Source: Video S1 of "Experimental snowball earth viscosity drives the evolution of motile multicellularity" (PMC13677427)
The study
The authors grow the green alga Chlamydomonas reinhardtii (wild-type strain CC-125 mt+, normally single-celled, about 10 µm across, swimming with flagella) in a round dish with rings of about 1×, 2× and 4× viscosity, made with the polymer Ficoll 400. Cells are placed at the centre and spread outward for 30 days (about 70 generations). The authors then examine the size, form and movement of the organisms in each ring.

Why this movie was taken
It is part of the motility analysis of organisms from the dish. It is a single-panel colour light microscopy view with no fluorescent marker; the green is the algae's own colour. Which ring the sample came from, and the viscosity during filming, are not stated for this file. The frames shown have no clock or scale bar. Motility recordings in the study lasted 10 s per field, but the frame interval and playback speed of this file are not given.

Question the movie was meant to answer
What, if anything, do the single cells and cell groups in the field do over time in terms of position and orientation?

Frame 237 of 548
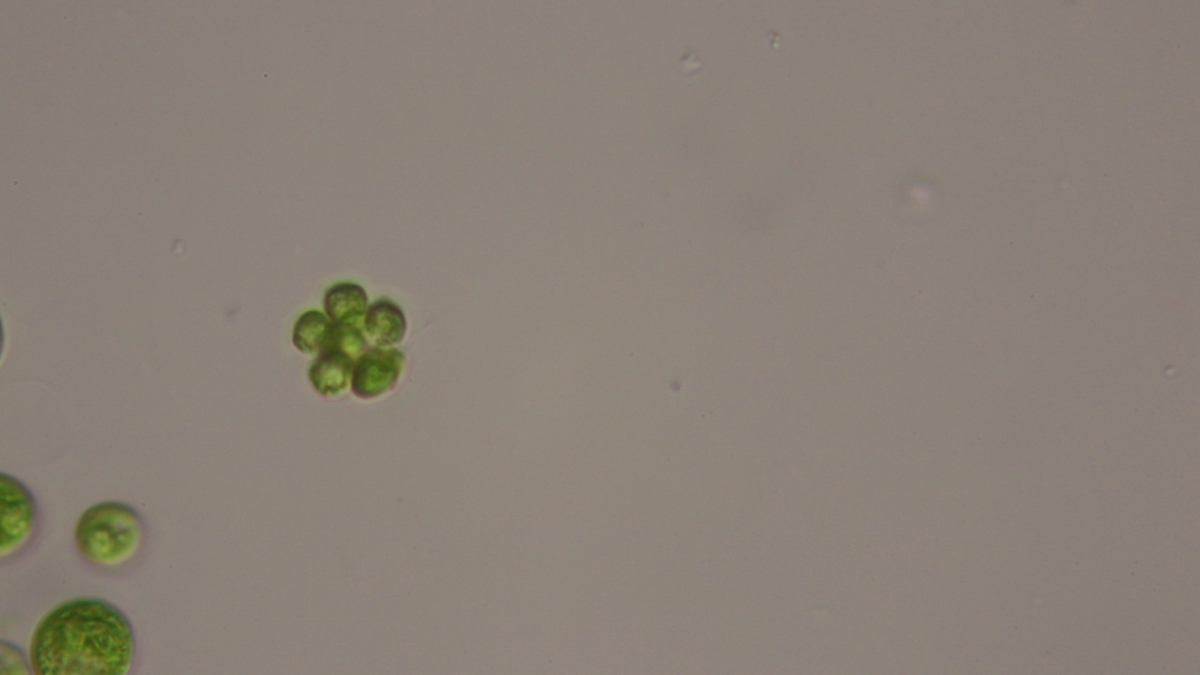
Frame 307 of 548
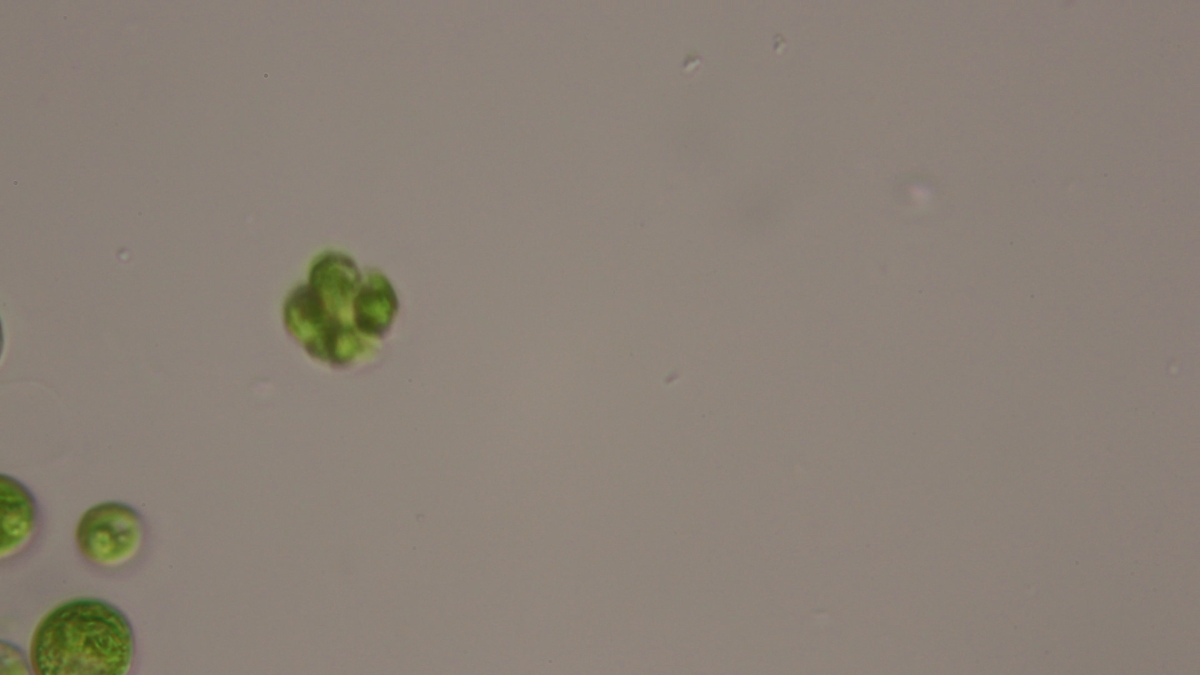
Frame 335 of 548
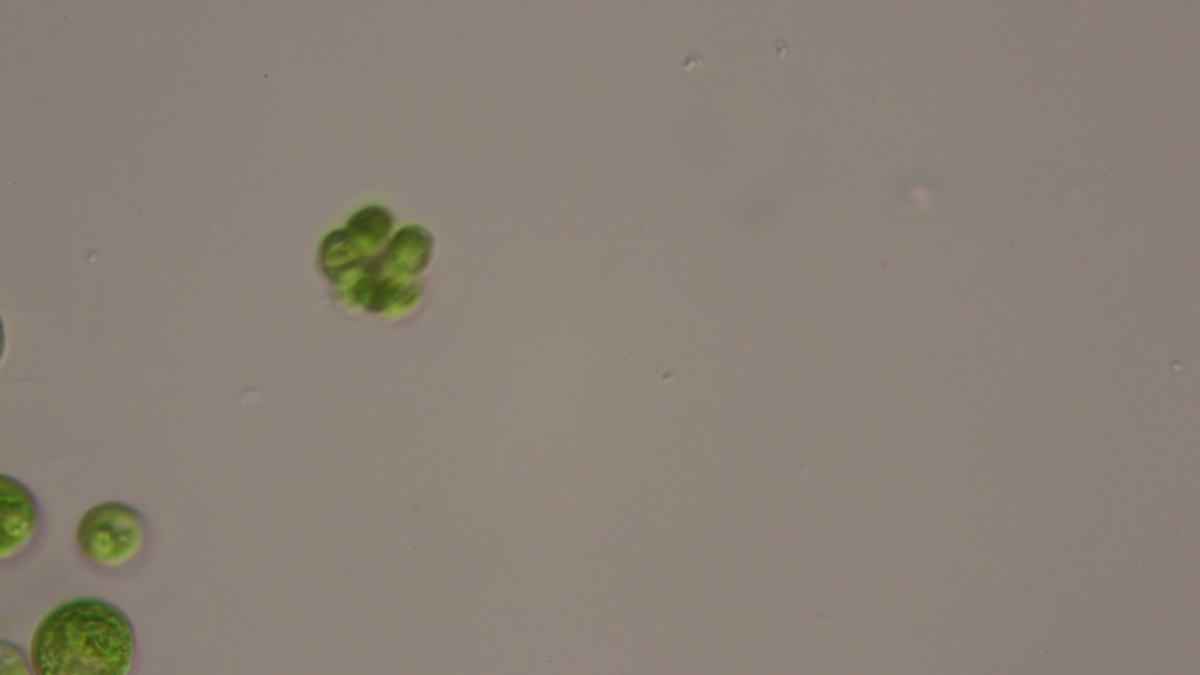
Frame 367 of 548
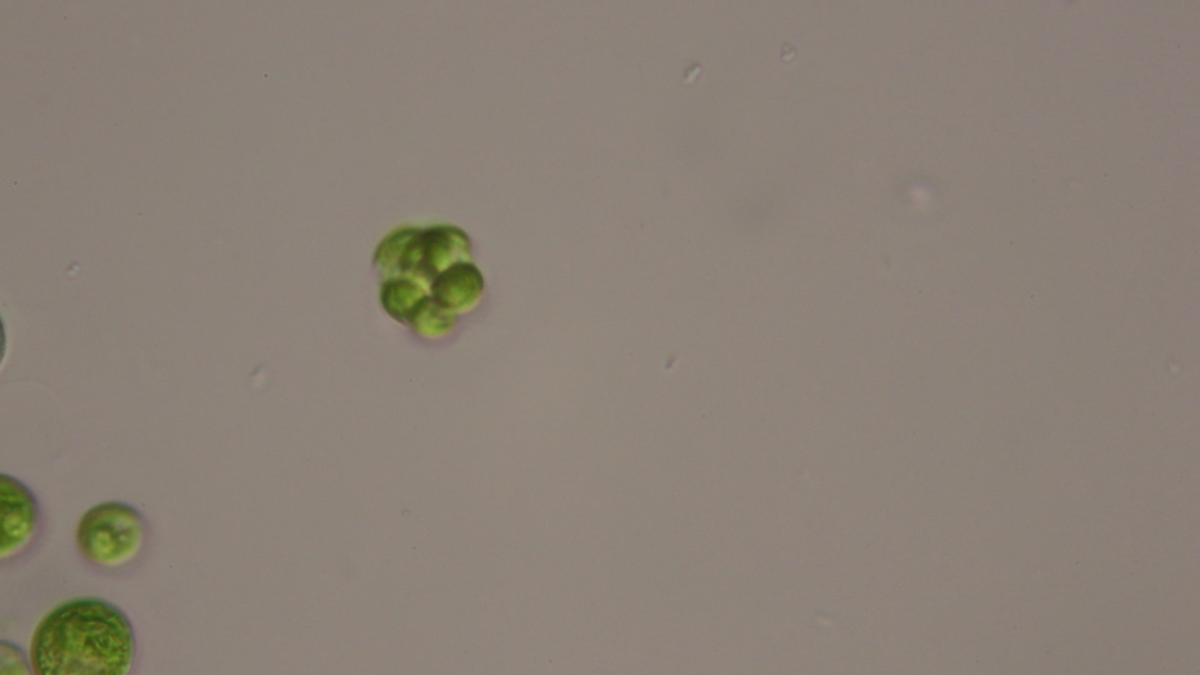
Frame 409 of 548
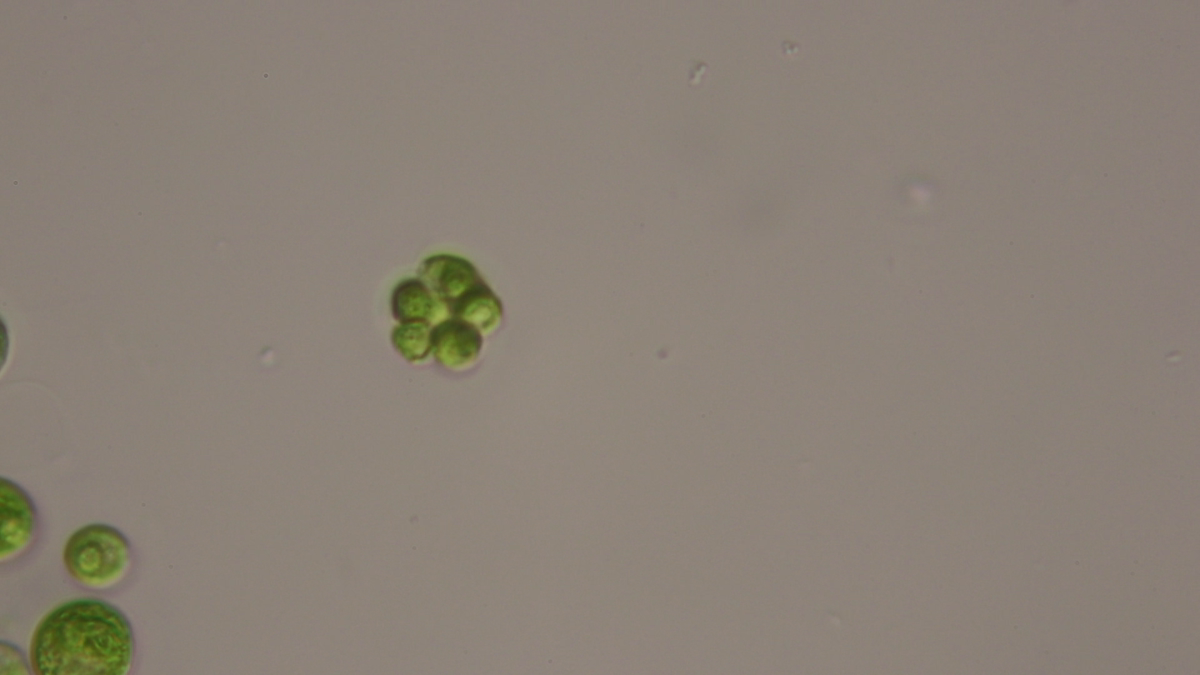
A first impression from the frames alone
The group keeps returning to one face-on pose, and in that pose it travels little. Seen: early on it tumbles through four-lobed and other views while covering ground. From about 235 a five-lobed rosette with a green centre dominates (235-281, 391, 409-479, 531-547). It is interrupted by tilts that partly reverse, and much of this period has little net travel. The final frames, with steady movement in this pose, are a counterexample. Inference: a body tumbling at random should not keep returning to one face. Its net thrust may point along the viewing axis and press it against the slide or coverslip, so apparent hovering is swimming into a wall. Alignment to the lamp axis (phototaxis) or uneven weight could do the same.

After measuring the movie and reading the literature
Swimming algal cluster settles into one pose
In one movie, a swimming cluster of algal cells that had been turning freely tipped away from one face three times and came back to it each time; during an earlier near-standstill a nearby speck was swept past it, so it had probably not switched off then, but what holds its pose is unknown.

Three tests that the claim needs cannot be run here: depth relative to the walls, response to light or tilt, and a second swimming group. The cause is therefore open.

What is seen concerns one group. It swims and turns freely at first. I matched every frame with every other after allowing in-plane rotation, with mirror images as control. From about frame 388 to the end it keeps one recognisable arrangement, one wide lobe and four round ones. It tips away at frames 406, 487 and 516 and returns in 3, 14 and 2 frames, three of three times. It rocks but does not spin about the viewing axis. The earlier rosette, 235-284, may be another face, so the first reader's single pose is really at least two episodes.

A body turning at random, tuned to lose its pose as fast as this one did early, rarely dwells so long. The null is simple and the window was chosen after seeing the movie, so a restoring influence is likely, not proven.

Travel is low in both episodes: 8.9 and 26 px per 30 frames, against 89 early. But the link between face and speed within the late movie is weak (p 0.08-0.09), and the last frames show steady travel in the pose.

During the near-standstill at 260-280, one debris speck was swept 58 px past the group, which moved under 3 px, and it went through focus. In the same period no far window moved more than 25 px (66 windows, 21 tracks; median about 3 px). The group was probably still driving flow then. This is one speck in one episode. In the late pose the same search found no clear stirring: specks 166-200 px away moved 0-12 px. Whether the late pose is active hovering is thus unknown.

Swimming into a surface would fit, but so would alignment to lamp or gravity, a loose tether, or lower activity. I put the surface at about 35%.

The paper's text and captions report planar speeds and image series, with nothing on pose or hovering. No figure or supplement could be opened. Its other movie does not swim. The nearest opened paper, on Gonium, already notes that out-of-plane swimming can lower projected speed; surface trapping of algae is known. What remains new is small: one irregular evolved group returned three times to one face. Deciding test: depth-resolved tracking with tracer beads, red and side light and a deep chamber, in many groups.

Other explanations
1) Alignment by lamp (phototaxis), gravity or uneven weight, no wall needed. For: would also restore one face. Against: nothing in the file; equally nothing excludes it. About 25%. 2) Partial adhesion or tether. For: rocking without net spin, returns; Chlamydomonas flagella can adhere to glass (established knowledge). Against: 77 px net travel in 409-548. About 15%. 3) Quiescence. For: speed and pose change fall together (rho 0.32), and no clear stirring in the late pose. Against: speck swept past in 260-280; the group still moves and rocks late. About 10%. 4) Chance dwell or generally lower activity late. For: one group, window chosen after seeing it. Against: exit time hardly changed (13 vs 10 frames) and match recovers at long lags. About 15%. 5) Stage or fluid drift: neighbouring cells shift 4 px at most, most far specks a few px; rejected. Repeated frames: none found. The speck moving by itself remains possible: it was nearly still for 48 frames before.

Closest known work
Nearest opened: PMC7616084, Gonium: swims with its plate nearly normal to the path, spins about that normal, and out-of-plane swimming is named as a possible cause of apparent slowing. Same projection caveat; differs in steady spin, absent here. PMC9586295 (opened): a biflagellate alga accumulates beneath an upper wall through gravity and wall torques; same kind of trapping, single cells. PMC7616083 (opened): choanoflagellate colonies as aggregate random walkers with morphology-set propulsion and torque; no restoring pose. PMC5790280 (opened): predator-evolved multicellular C. reinhardtii, mostly immobile; pose not analysed. PMC5070036 (opened): Volvox squirmer model; no matching pose result in the passages read. PMC4833199 (Dancing Volvox): could not be opened, a lead only. Left as new: only that one irregular, newly evolved Chlamydomonas group returned 3 times to one face; the mechanism is not new or shown.

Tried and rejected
All five-lobed views as one face: unproven. A strict face-speed rule: weak (p 0.08-0.09) and confounded with general slowing. Exact retracing of tilts: return frames match outbound ones only near the turning point. Thrust fixed to the body: matched poses share speed (r 0.21, p 0.008) and direction (cosine 0.30, p 0.03), but body-frame and lab-frame cosines are equal. Annulus jitter as a flagellar readout: inconclusive. First speck tracker jumped on noise, replaced by a check and checked by eye. Distant specks in a check were wrongly seeded; replaced by automatic tracks in a check. Stirring in the late pose: looked for, not found.

